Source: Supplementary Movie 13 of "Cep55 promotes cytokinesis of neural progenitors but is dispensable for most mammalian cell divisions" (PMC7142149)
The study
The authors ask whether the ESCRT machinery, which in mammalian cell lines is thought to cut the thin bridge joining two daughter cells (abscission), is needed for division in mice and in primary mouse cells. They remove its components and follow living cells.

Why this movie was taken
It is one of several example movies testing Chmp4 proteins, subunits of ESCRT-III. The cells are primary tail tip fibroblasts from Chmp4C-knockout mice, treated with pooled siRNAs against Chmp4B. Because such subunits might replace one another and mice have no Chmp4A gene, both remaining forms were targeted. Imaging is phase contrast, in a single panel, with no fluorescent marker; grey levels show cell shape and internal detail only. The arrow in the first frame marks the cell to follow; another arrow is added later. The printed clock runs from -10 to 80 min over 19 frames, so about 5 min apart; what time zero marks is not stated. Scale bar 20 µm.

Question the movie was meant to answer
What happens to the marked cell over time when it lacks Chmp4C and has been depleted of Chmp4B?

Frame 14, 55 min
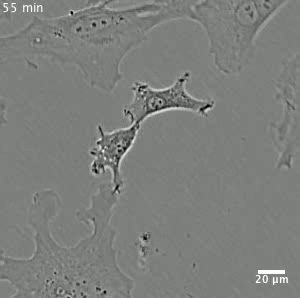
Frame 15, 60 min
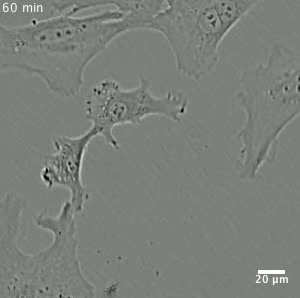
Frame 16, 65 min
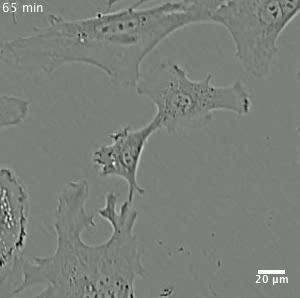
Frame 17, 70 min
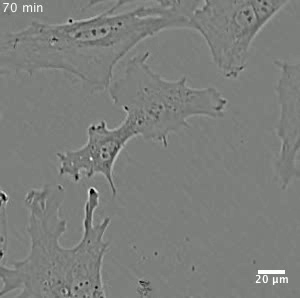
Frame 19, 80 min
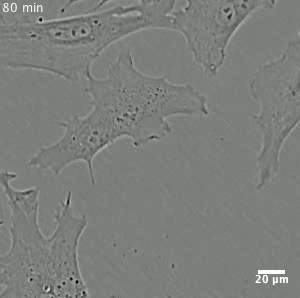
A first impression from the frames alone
Neighbours at both ends may limit how far the daughters pull apart, and regression follows loss of one contact. Seen: the lower daughter's far process reaches a neighbour at about 55-60 min, that contact breaks up into fingers at 65 min, and a gap is present at 70 min, when the nuclei first approach. Meanwhile the upper daughter's broad lobe expands up to the edge of another neighbour. Known: fibroblasts show contact inhibition of locomotion, and migration-driven traction can help break bridges. Inference: neighbours on both sides may have stopped the opposed crawling that would lengthen and thin the bridge, or loss of an outer anchor may have let tension draw the lower body back. Cell crowding could then decide between separation and fusion when ESCRT-III is low. This is one cell and the link is only coincidence in time.

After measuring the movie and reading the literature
Touching neighbours probably did not cause this re-fusion
Two newly divided fibroblasts fuse back together just as one loses touch with a neighbouring cell, but in this study's other movies all five daughter pairs seen touching neighbours still separated, so the timing is most likely a coincidence, although one cell cannot settle it.

The deciding test, outcome against neighbour distance across many divisions, cannot be run here: there is one regression, and the other movies are chosen examples. The tests that can be run mostly go against the causal reading.

Fibroblast daughters crawl apart while joined by a thin bridge, and pulling can help break it (PMC5823655). Here the daughters instead flow back into one cell. The first reader asked whether neighbours stopped them.

The lower contact is real. A process meets a neighbour at 55-60 min, the tips are within about 2 µm at 65 min, and a gap of about 16 µm is open at 70 min. Nuclear distance peaks at 60 µm at 65 min, then falls to 48, 33 and 30 µm, while the neck widens from about 5 to 27 µm. Against my reading, contact loss and first approach fall in the same 5-min interval, and the tail tip moves about 11 µm inward.

A pair hemmed in at both ends is not seen. The daughters moved apart while the lower one was in contact. The upper contact forms only at 65 min, about 120° from that daughter's outward direction, and its outward tip faces empty substrate. Nor does the lower daughter simply recoil: its free left edge advances about 23 µm while its nucleus goes back.

In five other movies I followed seven divisions. All five pairs touching a neighbour separated: one in Movie 12, one in Movie 5 and three in Movie 14. Four were Chmp4-depleted. Movie 12 is the closest match: the process lets go of its neighbour by 45 min, yet the bodies stay about 70 µm apart and part. It is the only clear release, so that comparison is one cell against one. Conversely, failures appear without another spread fibroblast in the crop in Fig. 5i and apparently in Supplementary Fig. 14c.

The paper shows this cell in Fig. 7c and counts such failures at 5.9% in wild type, 3.1% in Chmp4C knockouts and 1.7% after co-depletion. Supplementary Figs 12, 14 and 16 do not score neighbours. The known density effect, in HeLa, runs the other way: crowding speeds abscission.

Seen: contact, its loss, and regression at the same time in one cell. Untested: any cause. Background regression with incidental contact is about 75% likely; anchor loss and the reverse order, regression pulling the process free, remain possible.

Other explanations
(1) Neighbours block opposed crawling: about 5%. For: lower contact is roughly outward. Against: distance grew 44 to 60 µm DURING contact; the upper outward side was free; 5 of 5 contacting pairs elsewhere separated.
(2) Loss of an outer anchor lets tension draw the lower body back: about 10%. For: timing, tail tip and nucleus move inward. Against: left edge advances; Movie 12 releases without regressing. Only Movie 12 clearly tests release, so this is n = 1 against n = 1.
(3) Reverse order, regression pulls the process free: about 10%; neck may be slightly wider at 65 min (5 to 7 µm, near measurement error) before the gap. 5-min sampling cannot order these.
(4) ESCRT-III loss as cause: not favoured, failure is not raised by depletion in these cells; untestable for one cell.
(5) Jitter artefact: excluded for within-frame distances and neck width. (6) Overlap, not fusion: unlikely, no boundary visible at 75-80 min, but there is no membrane marker.

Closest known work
Nearest, opened (passages): PMC5823655, human fibroblasts without a midbody separate by migration-driven traction, poorly on soft matrix or poly-L-lysine; same idea that crawling apart breaks bridges, no neighbour effect. PMC4571092, opened: dermal fibroblasts on soft substrate fail after bridge formation, about 23% of mitotic cells; same endpoint, different cause. PMC9730121, review, opened: HeLa at high density have slack bridges and FASTER abscission; the known density effect runs opposite to the proposal, in cells that use ESCRT. PMC5988567, abstract opening only: contact inhibition of locomotion in neural crest, not division. PMC7142149, source, opened: reports the regression, not the contact. Left as new: only the untested idea that neighbour contact or its loss decides the outcome in fibroblasts.

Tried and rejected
The deciding test, outcome against neighbour distance over many divisions, cannot be run: the movies are selected examples with one regression. Phase correlation gave poor alignment and was replaced by debris matching. The halo-width detector lost an edge in frames 16, 18, 19. Movie 14's three arrowed divisions were all followed; its unarrowed cells were not. Movie 14 frames often repeat, and it is on PLL. Seven searches found no paper on neighbour contact deciding fibroblast abscission.

